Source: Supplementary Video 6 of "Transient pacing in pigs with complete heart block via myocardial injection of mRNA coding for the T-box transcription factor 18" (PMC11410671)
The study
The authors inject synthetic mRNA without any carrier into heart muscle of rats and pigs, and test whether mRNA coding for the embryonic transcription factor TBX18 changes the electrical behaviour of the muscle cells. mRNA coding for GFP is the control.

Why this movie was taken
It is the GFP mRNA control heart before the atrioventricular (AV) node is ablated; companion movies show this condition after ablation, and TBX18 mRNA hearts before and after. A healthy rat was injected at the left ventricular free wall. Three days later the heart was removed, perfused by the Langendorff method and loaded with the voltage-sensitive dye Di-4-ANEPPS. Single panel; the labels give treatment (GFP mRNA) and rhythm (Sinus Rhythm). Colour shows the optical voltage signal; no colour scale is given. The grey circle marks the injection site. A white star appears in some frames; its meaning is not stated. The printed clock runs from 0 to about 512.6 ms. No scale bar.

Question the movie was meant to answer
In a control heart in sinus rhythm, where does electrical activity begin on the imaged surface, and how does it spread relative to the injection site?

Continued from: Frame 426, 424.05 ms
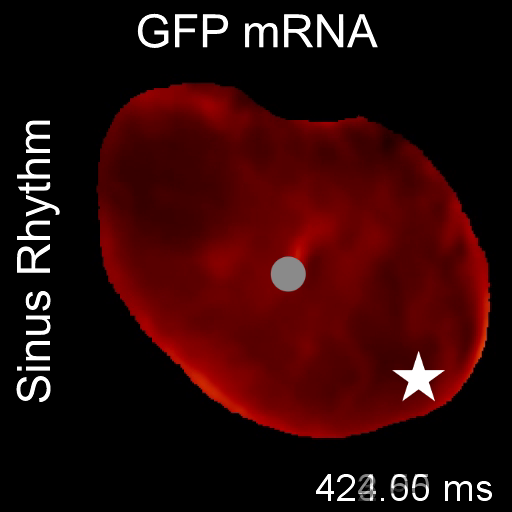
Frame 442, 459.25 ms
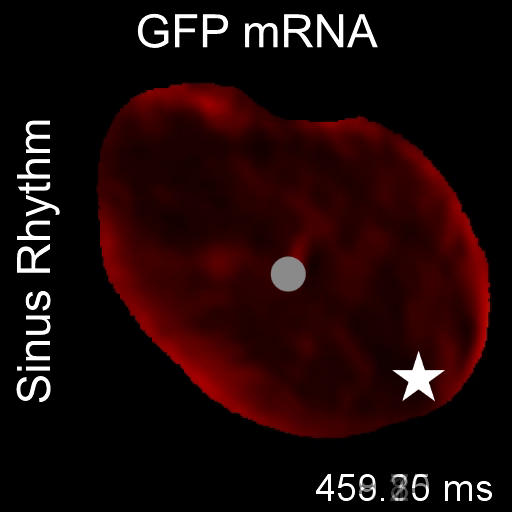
The ventricular myocytes move toward diastole again, about 105 ms after the starred focus fired. Signal drains everywhere at once, with no front or upstroke, and the fall slows after about 448 ms, though the sheet still averages about twice its level before the beat. Muscle around the GFP mRNA site and toward the star catches up with the region beyond the site that recovered early, leaving the interior almost uniformly low. This is expected as the cells converge on the potassium-dominated resting potential, with inward rectifier current probably drawing them there. Sodium channels should be available again, yet neither the site nor the focus fires.

The streak touching the site dims but keeps its dark partner, and a thin curved line becomes visible between the site and the star as its surroundings fall. Well-coupled myocytes should not sustain such narrow voltage differences, so these probably trace coronary vessels or other fixed structures displaced during relaxation. The rims dim more slowly than the interior without launching a wave, again favouring edge motion over delayed repolarization.

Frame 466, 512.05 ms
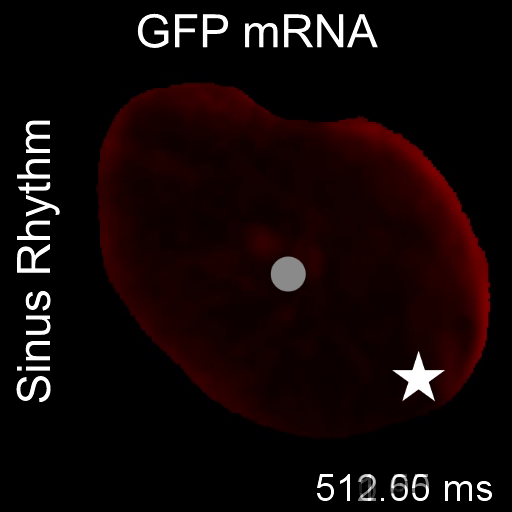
The ventricular myocytes approach electrical rest again, about 158 ms after the starred focus fired. Signal drains without a front or upstroke, and the margin opposite the starred side loses about half of its remaining glow between about 476 and 503 ms. A similar tail followed the first beat and also left a faint rim between the notch and the star. This repeat fits relaxation after contraction, perhaps with slow final repolarization, better than random drift.

Beside the GFP mRNA site, the streak fades while a faint patch emerges on another flank by about 503 ms, probably through tissue movement. It sends out no wave.

The movie ends well before the next beat would be due. Across both recorded beats, activation begins at the star, additional breakthroughs join it, and muscle bordering the control site is captured about 2-4 ms later without visible block. The site never leads.

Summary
Ventricular myocytes form a coupled sheet: sodium current fires each cell, gap junctions pass the impulse on, and potassium currents restore rest. In sinus rhythm the His-Purkinje network normally delivers excitation to the inner wall, so the epicardium fires where waves surface. Di-4-ANEPPS signal shows two such beats here, 346 ms apart (about 173 per minute). Each starts near the starred margin, at about 7-9 ms and 353-355 ms. A second marginal group follows by about 1.5 ms, the injection site's focus-facing flank by about 2 ms, and a third marginal group by about 3 ms. The fronts merge, surround the GFP mRNA site by about 13 and 359 ms, and finish in a marginal pocket beyond it; half-upstroke times span only about 9 ms. The sheet then repolarizes broadly, without a travelling front: most of the fall takes about 80 ms, and a faint tail lasts past 150 ms. Between beats, patches and rims change slowly. One fast event stands out: the notch margin brightens at about 304-325 ms, probably the atria firing about 48 ms before the second ventricular beat.

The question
Activity on the imaged surface begins at the starred margin, away from the injection site, then spreads inward while further groups fire and merge with it. The tissue around the site is captured about 2-4 ms after the focus, without visible delay or block, and never leads. The movie answers this clearly for the imaged surface: frames at 8.80-13.75 ms show it, and 354.75-359.70 ms repeat it almost exactly. It answers the origin only partly. Conducted sinus activation fits the multiple breakthroughs and the earlier notch signal, but atria and Purkinje fibres are not directly seen, the interval before the first beat is not recorded long enough to show a matching atrial signal, the marker hides the site itself, and this is two beats in one heart.

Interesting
The notch signal rises within about 5 ms, weakens inward and comes before the ventricles at a delay near the 39 ms PR interval of perfused rat hearts (PMC6628866). After AV ablation in the companion GFP movie, a similar edge signal falls on the ventricular plateau instead, as expected from separate tissue. I am fairly confident that it is atrial. An atrial electrogram recorded with the movie would test it.

Recovery does not retrace activation. The third breakthrough fires after the star yet recovers further (31.90 and 367.95 ms), and muscle around the site lags: it takes about 36-41 ms from upstroke to half recovery, against 20-22 ms at the third breakthrough and beyond the site. This suggests regional differences in potassium current or an injection effect, but contraction can distort the recovery signal (PMC10952556). I am moderately sure of the pattern, not the cause. Mapping uninjected and saline-injected hearts with motion blocked, then patch-clamping cells from each region, would test it.

The same activation order in both beats, with muscle beside the site rising before the main front reaches it, suggests fixed Purkinje exits and transmural arrival. I am fairly confident of the order, less of the route. Endocardial plus epicardial mapping, followed by Purkinje labelling, would test it.

A streak with a dark partner beside the site appears during recovery, fades, and returns faintly in mid-diastole (about 230-305 ms) with no upstroke. It is probably motion at a vessel or needle track, though poorly coupled scar is possible; my confidence is moderate. Ratiometric imaging with a contraction blocker, then histology for fibrosis and connexin 43, would separate these.

